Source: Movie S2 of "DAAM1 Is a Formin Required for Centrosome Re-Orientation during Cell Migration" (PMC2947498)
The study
The authors examine where DAAM1, an actin-nucleating formin linked to Wnt signalling, sits in cultured mammalian cells, and test how changing its level affects cell polarity and migration.

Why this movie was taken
It is the knockdown half of a pair; Movie S1 shows control siRNA cells. The two share one caption, and this file is taken as Movie S2 from the file order and label. COS-7 cells were transfected with siRNA against DAAM1 (si2318), and the monolayer was scratched with a pipette tip two days later. Single panel, phase contrast, 10x lens, no fluorescent marker. The nuclei of 6 cells were tracked by ImageJ in every frame; each coloured line is the path of one cell, added to the image afterwards. One image every 15 min over 12 h (48 frames). No clock or scale bar is printed in the frames.

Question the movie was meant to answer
How do COS-7 cells treated with DAAM1 siRNA move after a scratch wound, in path, direction and speed?

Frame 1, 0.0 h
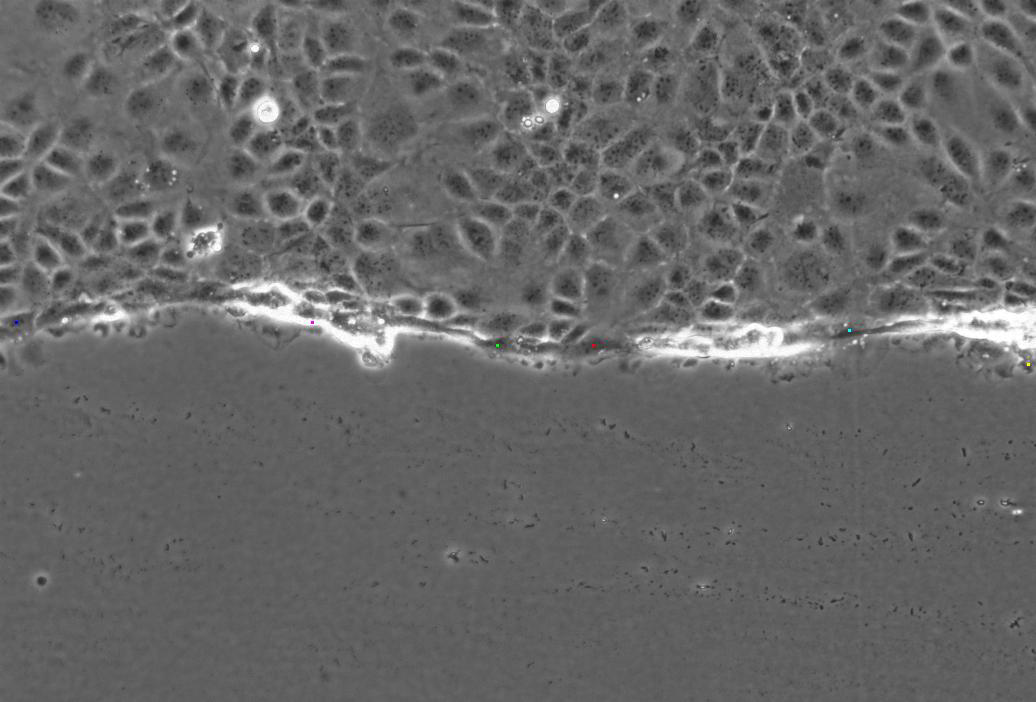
The scratch has just turned a confluent sheet of COS-7 cells, a fibroblast-like monkey kidney line, into a tissue with one free edge. Behind it the cells are still packed and polygonal, with a few much larger, flatter cells among them. At the margin the sheet is thick and phase-bright, probably because the pipette tip lifted, folded and bunched the cells. Small ragged bits fringe this ridge, perhaps torn cell remnants or first protrusions, but no broad, flat lamellipodia extend into the cleared area, so the margin cells do not yet look polarised toward it.

In such wounds, losing neighbours on one side normally lets Rac and Arp2/3 build branched actin into a leading lamellipodium, while adhesions, Rho-driven contraction and microtubules steer and pull the cell body along. Formins such as DAAM1 add unbranched filaments; DAAM1 binds Dishevelled and Rho, linking Wnt signalling to the cytoskeleton.

Two days of siRNA should have lowered DAAM1, though phase contrast cannot show how far, or in which cells. The test is whether these cells can still choose a direction and keep to it. The six tracked nuclei, all at or near the margin, are only starting points so far, and any defect must be judged against the control movie.

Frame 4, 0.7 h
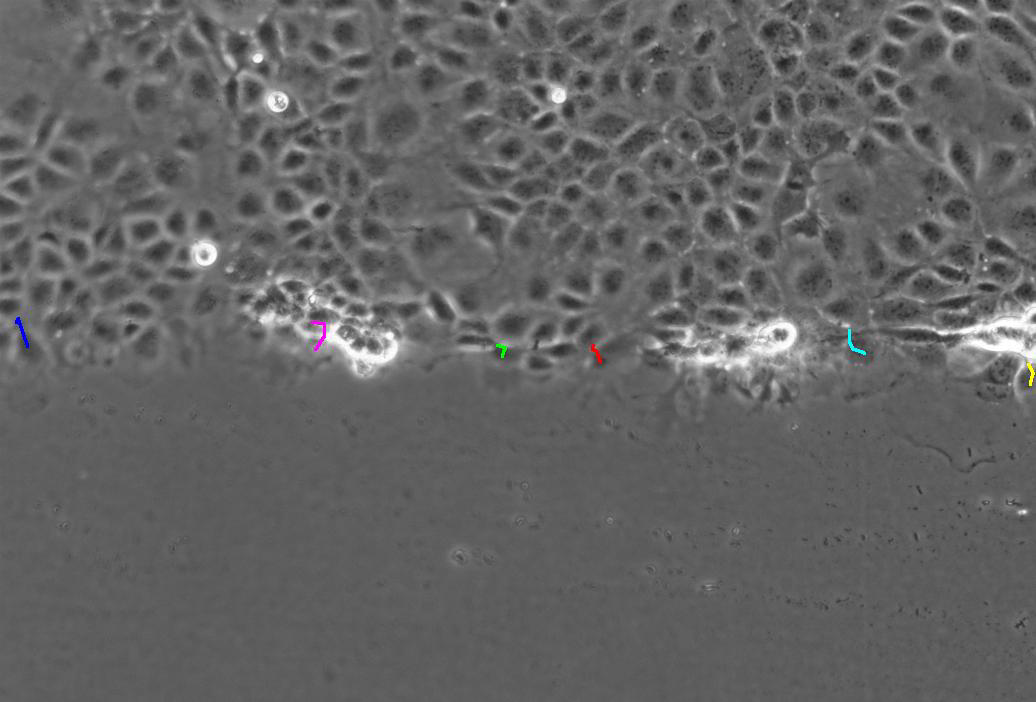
The lifted margin is unfolding and reattaching to the dish, which supports the idea that its bright ridge was folded, bunched cells. It settles unevenly: the stretch around the leftmost tracked cell flattens within about half an hour, revealing separate cell bodies, while three stretches stay thick and bright. There, cells are probably still piled up or poorly attached.

Beneath the bright clump right of centre, margin cells now put out a ragged fringe of flat protrusions. Farther right, a thin curved contour, already well ahead of the margin at 0.2 h, is probably the front of a very thin lamella. DAAM1-depleted cells can therefore apparently still protrude, as expected if Rac and Arp2/3 drive these sheets.

All six tracked nuclei end slightly nearer the gap, but several bend or move sideways first. Three steps cannot reveal a steering defect. The whole field also slides along the wound by about as much as the smaller sideways steps, and some advance is probably passive, as the folded edge relaxes and carries nuclei with it.

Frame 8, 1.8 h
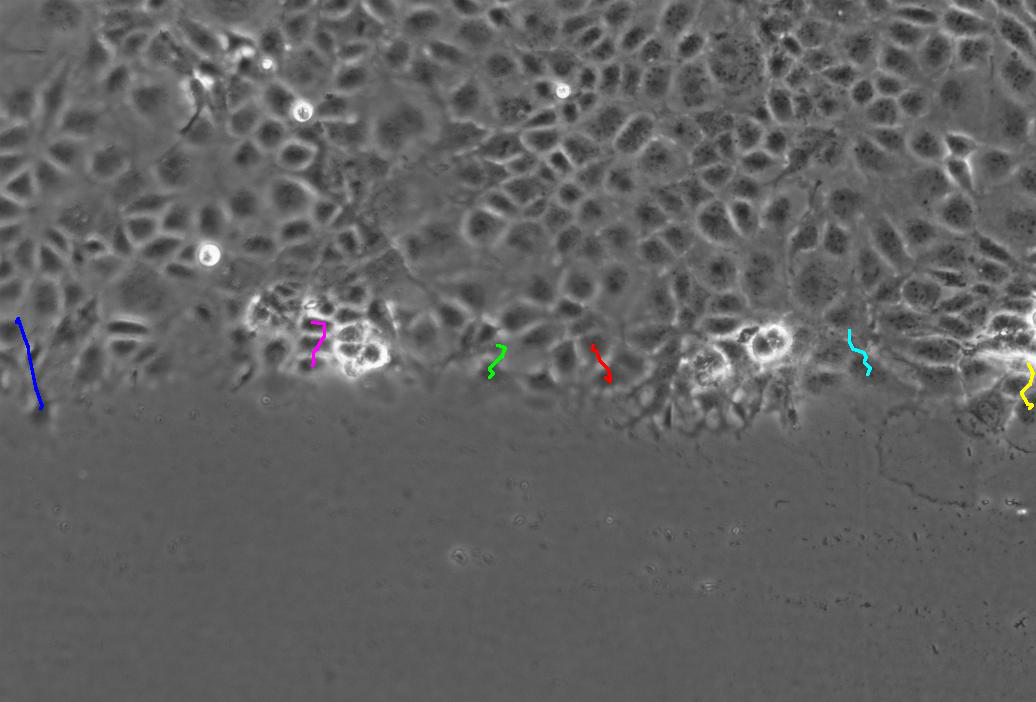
The margin is changing from a recoiling edge into an actively crawling one. The bright folds keep resolving: the far-right one separates into spindle-shaped cells lying along the wound, and the one right of centre shrinks to a few rounded cells while its fringe lengthens into splayed, finger-like processes. Cells freed from the piles are probably regaining adhesions and with them traction.

The thin contour on the far right advances steadily into the gap, supporting its reading as a lamella front. Protrusion therefore persists under DAAM1 siRNA, probably through Arp2/3-built actin.

All six nuclei now lie deeper into the gap, so the cells sense which side is free. The leftmost goes farthest, but mainly in one lurch between 1.0 and 1.5 h, followed by near-arrest at 1.8 h, which suggests release of a strained attachment rather than steady crawling. The others take shorter, kinked paths with sideways steps. This could be weak directional persistence, or simply tugging by neighbours; the control movie must decide.

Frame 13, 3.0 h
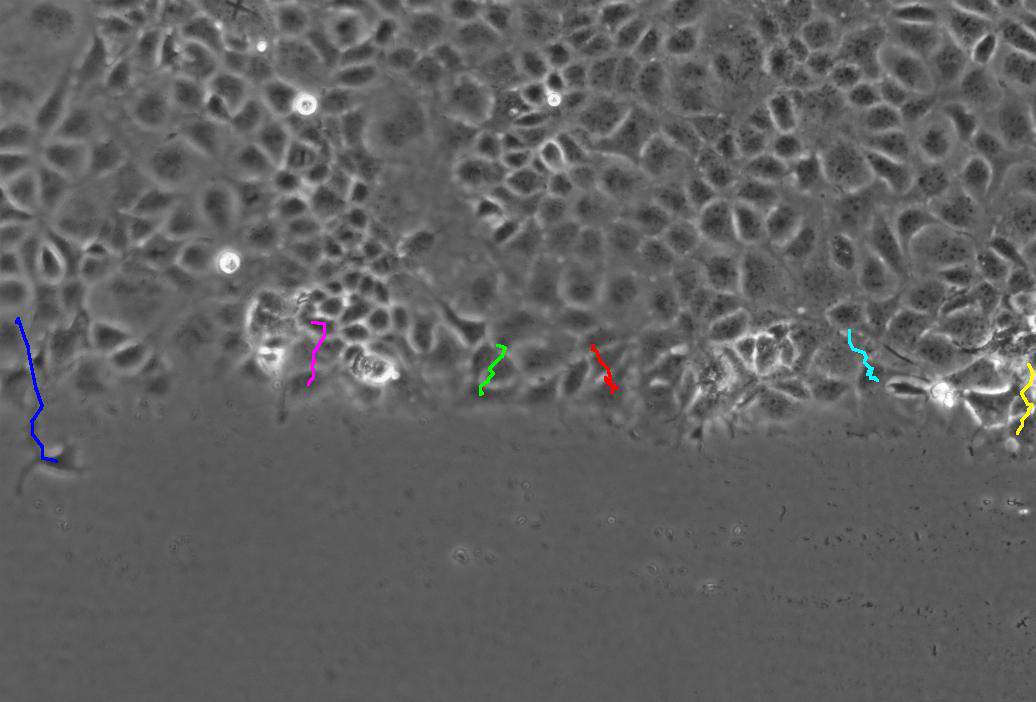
The margin cells now show that protruding and holding ground are separate steps. The broad lamella on the far right, extended until about 2.2 h, collapses by 2.5 h into spikes resembling retraction fibres, and its cells then bunch up, phase-bright. Myosin contraction probably overcame young adhesions. DAAM1 loss could make them fragile, but lamella collapse also occurs in normal cells, and one case cannot decide.

The leftmost tracked cell resumes moving, so its near-arrest was only a pause. It breaks ahead of the sheet, zigzags, then turns along the wound with processes pointing in different directions, suggesting competing fronts rather than one stable one.

The other five nuclei gain much less ground, and the two right of centre barely advance. Meanwhile the left-centre pile largely resolves into small, tightly packed cells, and the splayed fringe right of centre shortens into a more continuous margin. The sheet thus keeps repairing its edge while making modest progress.

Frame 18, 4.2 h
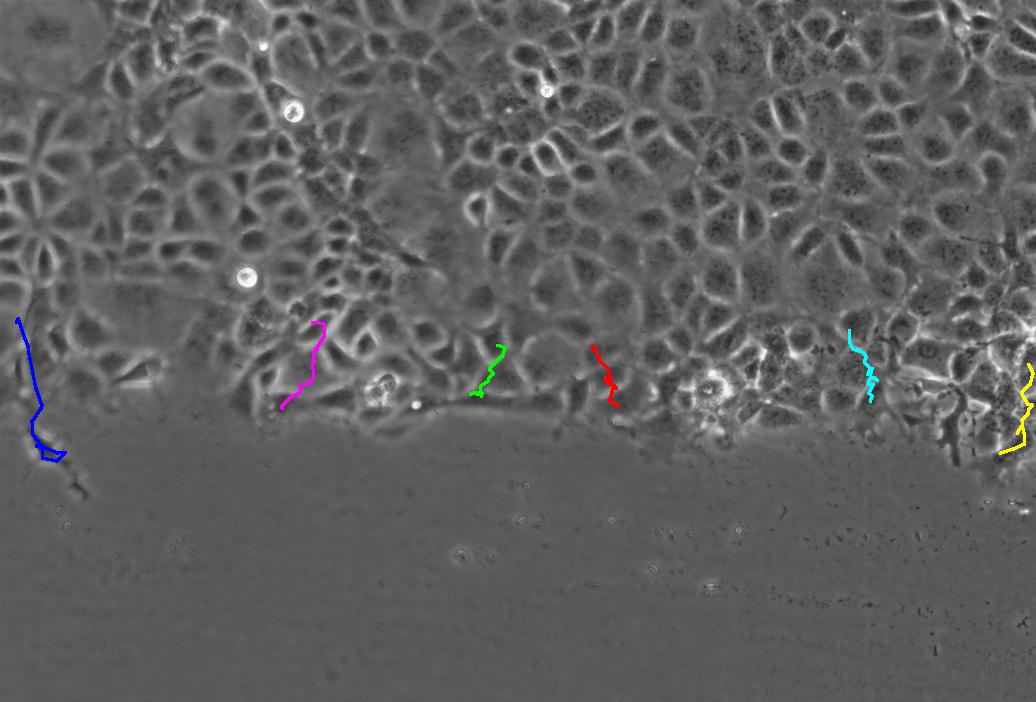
The sheet is now consolidating its edge more than advancing. Between the second and fourth tracked cells from the left, the margin draws into a smooth, taut border with long, thin cells stretched along it and few protrusions into the gap. In other epithelia, such borders often carry a contractile actomyosin cable that restrains lamellipodia. One may be present here, but stretched edge cells alone could look the same.

The leftmost tracked cell reverses: its nucleus loops back toward the sheet and ends with no net gain, leaving a small dark remnant ahead, probably a torn-off process. Breaking ahead at 3.0 h therefore did not commit it to a lasting front. Its right-hand neighbour advances steadily but obliquely, the middle three creep or jitter, and the far-right one veers along the wound.

Far-right cells re-spread and send out dark, branched processes, so their collapse was reversible. Left-centre pile cells also flatten and enlarge. Motility persists, while sustained direction looks weaker; without the control, DAAM1 loss remains only one explanation.

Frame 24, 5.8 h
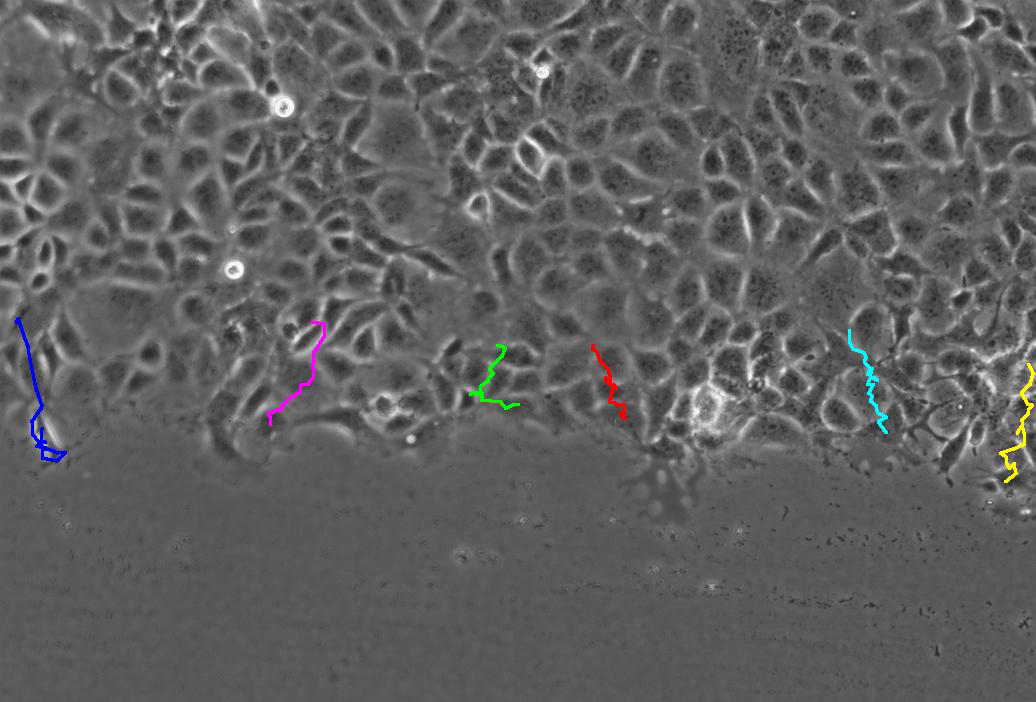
The margin is advancing again, by brief local protrusions rather than one coordinated front. The taut border left of centre loses much of its long, stretched outline, and a thinner, flatter edge now lies ahead of it. Any actomyosin cable there was therefore temporary, or the border was only stretched cells.

Just right of the fourth tracked cell, an untracked neighbour builds a thin, smooth lamella that grows from about 4.8 h to 5.5 h. By 5.8 h that sheet is splayed and perforated, probably because it thins and tears back between ribs that stay attached. At the far right, spindle-shaped cells reach into the gap and hold that reach until 5.8 h, although they add little after about 5.2 h, so these extensions persist without drawing the sheet after them.

The third tracked cell turns nearly parallel to the wound. The fifth makes steady progress, the far-right one zigzags forward, the second gains a little late, and the leftmost drifts back toward the sheet. Direction thus differs from cell to cell along one edge, as weakened polarity could produce, but neighbour tension could do the same.

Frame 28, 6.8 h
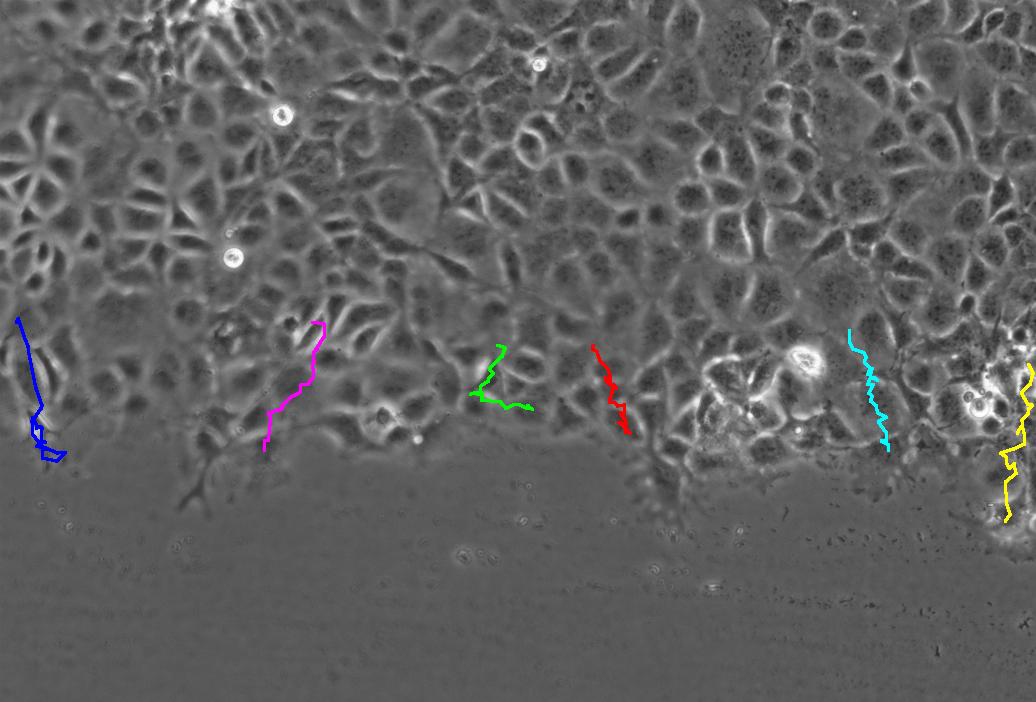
Margin cells divide between two outcomes this hour: protrusions that hold and draw the cell body forward, and ones that collapse. Right of the fourth tracked cell, the neighbour's perforated lamella narrows into branched fingers by 6.0 h, and that cell's thicker body then follows into its base. Contraction is probably pulling on adhesions that held, so protrusion and advance are well coupled here. Beside the second tracked cell, a broad front likewise sharpens into a forked process.

At the far right, the spindle cells hold their reach until about 6.0 h, then shorten at 6.2 h and by 6.5 h bunch into a bright, blebby cluster. A thin cell farther left also blebs and rounds up. Blebbing suggests strong cortical contraction with lost adhesion, or early death; mitotic rounding is possible for the single cell.

The far-right nucleus now runs almost straight into the gap and gains most, so sustained direction remains possible under DAAM1 siRNA. The second, fourth and fifth gain modestly, the third still drifts along the wound, and the leftmost stalls.

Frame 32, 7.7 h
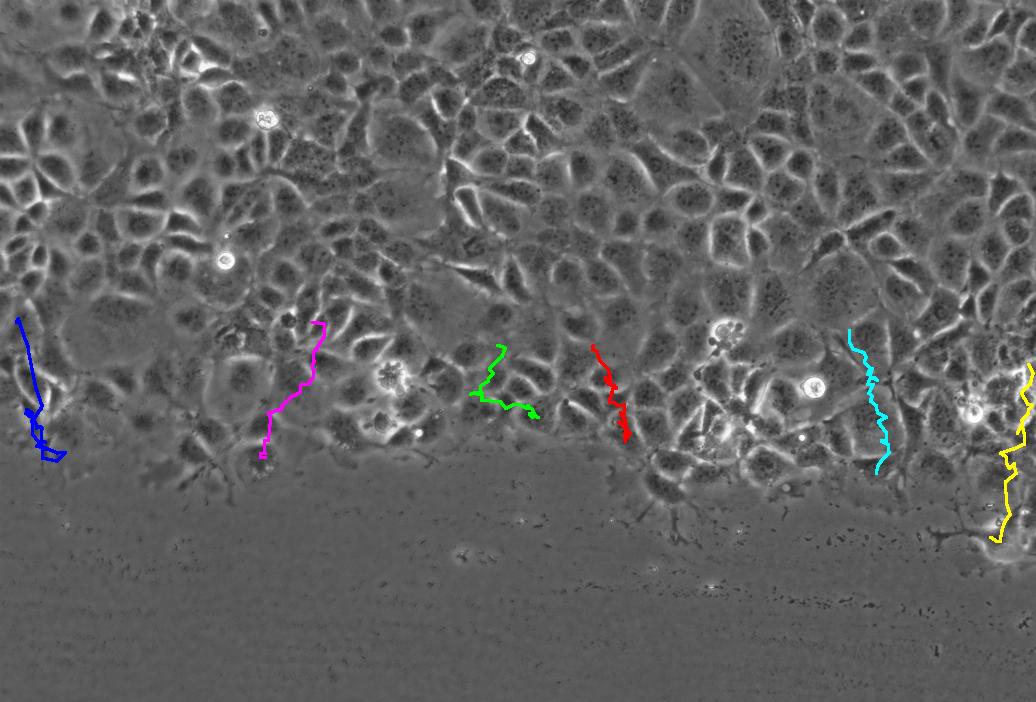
The margin keeps protruding, but most fronts are fans of short spikes that move little cell mass into the gap. Beside the second tracked cell, the forked process retracts by 7.0 h and is replaced by several splayed processes, while that nucleus barely advances. Right of the fourth, the neighbour's body elongates behind its fingers, then at 7.7 h becomes rounder, with spikes still reaching ahead; its adhesions probably hold, but traction is spread over several directions. At the far right, the leading cell grows a branched process along the wound and its nucleus shifts that way, so its straight run does not last. The fifth advances, then veers, the third and fourth creep, and the leftmost slips slightly back.

Strongly blebbing cells appear behind the margin, one between the second and third tracked cells from about 7.0–7.2 h, another in the right-of-centre pile by 7.5–7.7 h. Persistent lobes suggest apoptosis, possibly from scratch damage or siRNA stress. The thin cell that had bunched up and blebbed near that pile is a smooth sphere by 7.2 h; blebbing before rounding favours death or detachment over mitosis. By contrast, a large flat cell behind the third tracked cell now shows dark bars in place of a smooth nucleus, probably condensed chromosomes, so this sheet may still be dividing.

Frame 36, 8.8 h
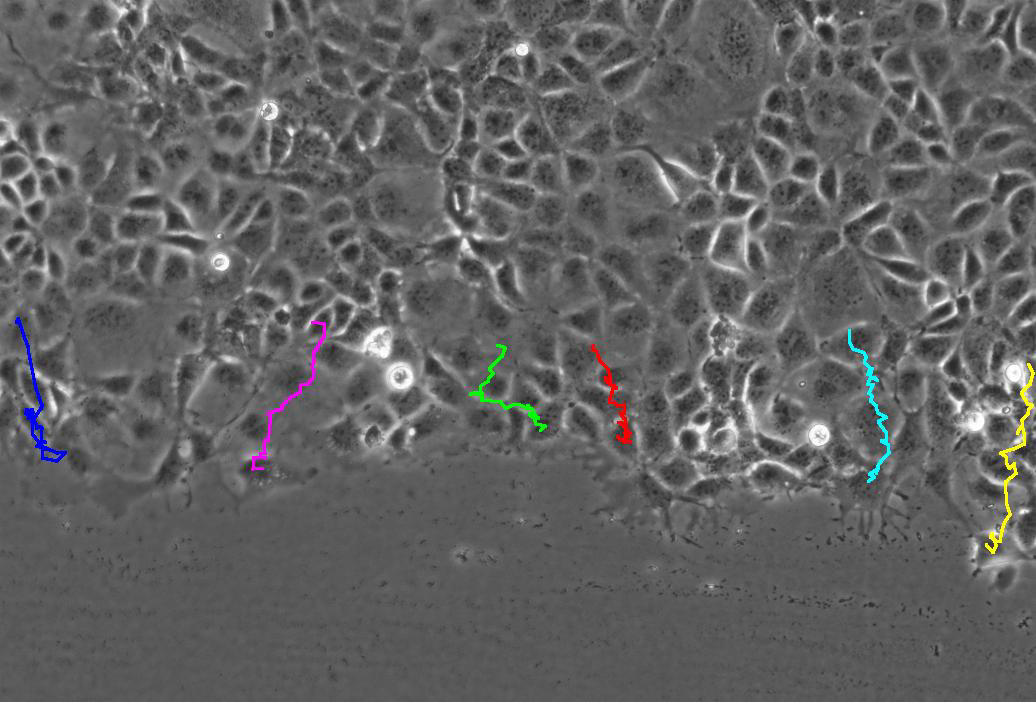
The margin cells keep rebuilding their fronts, but their nuclei gain little. Near the second tracked cell, the splayed processes shorten and by 8.8 h broad, thin lamellae flank that cell, probably a shift from spiky to branched-actin, sheet-like protrusion. At the border between the fifth cell and its spindle-shaped neighbour, a broad front present at 8.2 h gathers into a dark spike at 8.5 h and splays into spikes at 8.8 h, as expected if contraction and protrusion alternate. The fifth nucleus moves only slightly, obliquely. At the far right, the process along the wound is gone by 8.2 h and the nucleus jitters forward. The leftmost stays put and the fourth jitters, so poor coupling persists, though without proving a DAAM1 effect.

Behind the third tracked cell, the flat cell's dark bars stay clumped to about 8.2 h, and by 8.8 h it has drawn into dark lobes around one bright point, probably a mitosis reaching cytokinesis without full rounding.

The right-of-centre blebbing cell breaks into granular lobes, strengthening apoptosis. The smooth sphere slides marginward in one step and stays undivided. The other blebbing cell becomes a smooth sphere, with a smaller sphere against it at 8.0 h and a blebbing body beside it from 8.2 h; its fate is unclear.

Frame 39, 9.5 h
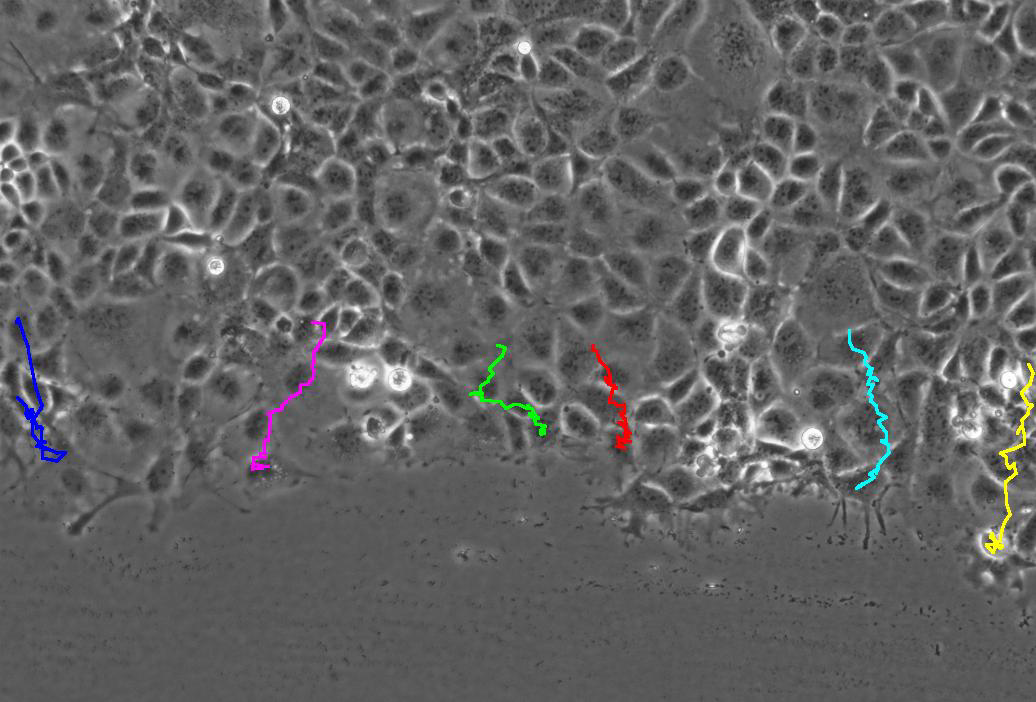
The sheet behind the margin is probably adding cells while the front keeps reshaping itself. Behind the third tracked cell, the bright star-shaped point where dark lobes met opens between 8.8 and 9.0 h and leaves separate dark-nucleated cells that move apart by 9.5 h, as daughters would after cytokinesis. To its right, a long, narrow, bright-edged cell becomes two bodies by 9.2 h, still joined by a thin link at 9.5 h, which also looks like division. Both cells divide while stretched rather than round. The local loosening therefore need not be a snapped contractile strand, although dividing cells do pull on and release their neighbours.

At the margin, the broad lamella between the first and second tracked cells becomes a long, thick oblique arm by 9.2 h, with a second process beside it by 9.5 h. Right of the fourth cell, a spiky fringe widens along the wound. The fifth nucleus creeps obliquely behind lengthening spikes; the second to fourth jitter, and the leftmost slips back into the sheet. The far-right cell rounds up brightly and stalls.

The smooth spheres remain undivided for longer than these divisions take, further weakening mitosis for them, while blebbing persists nearby.

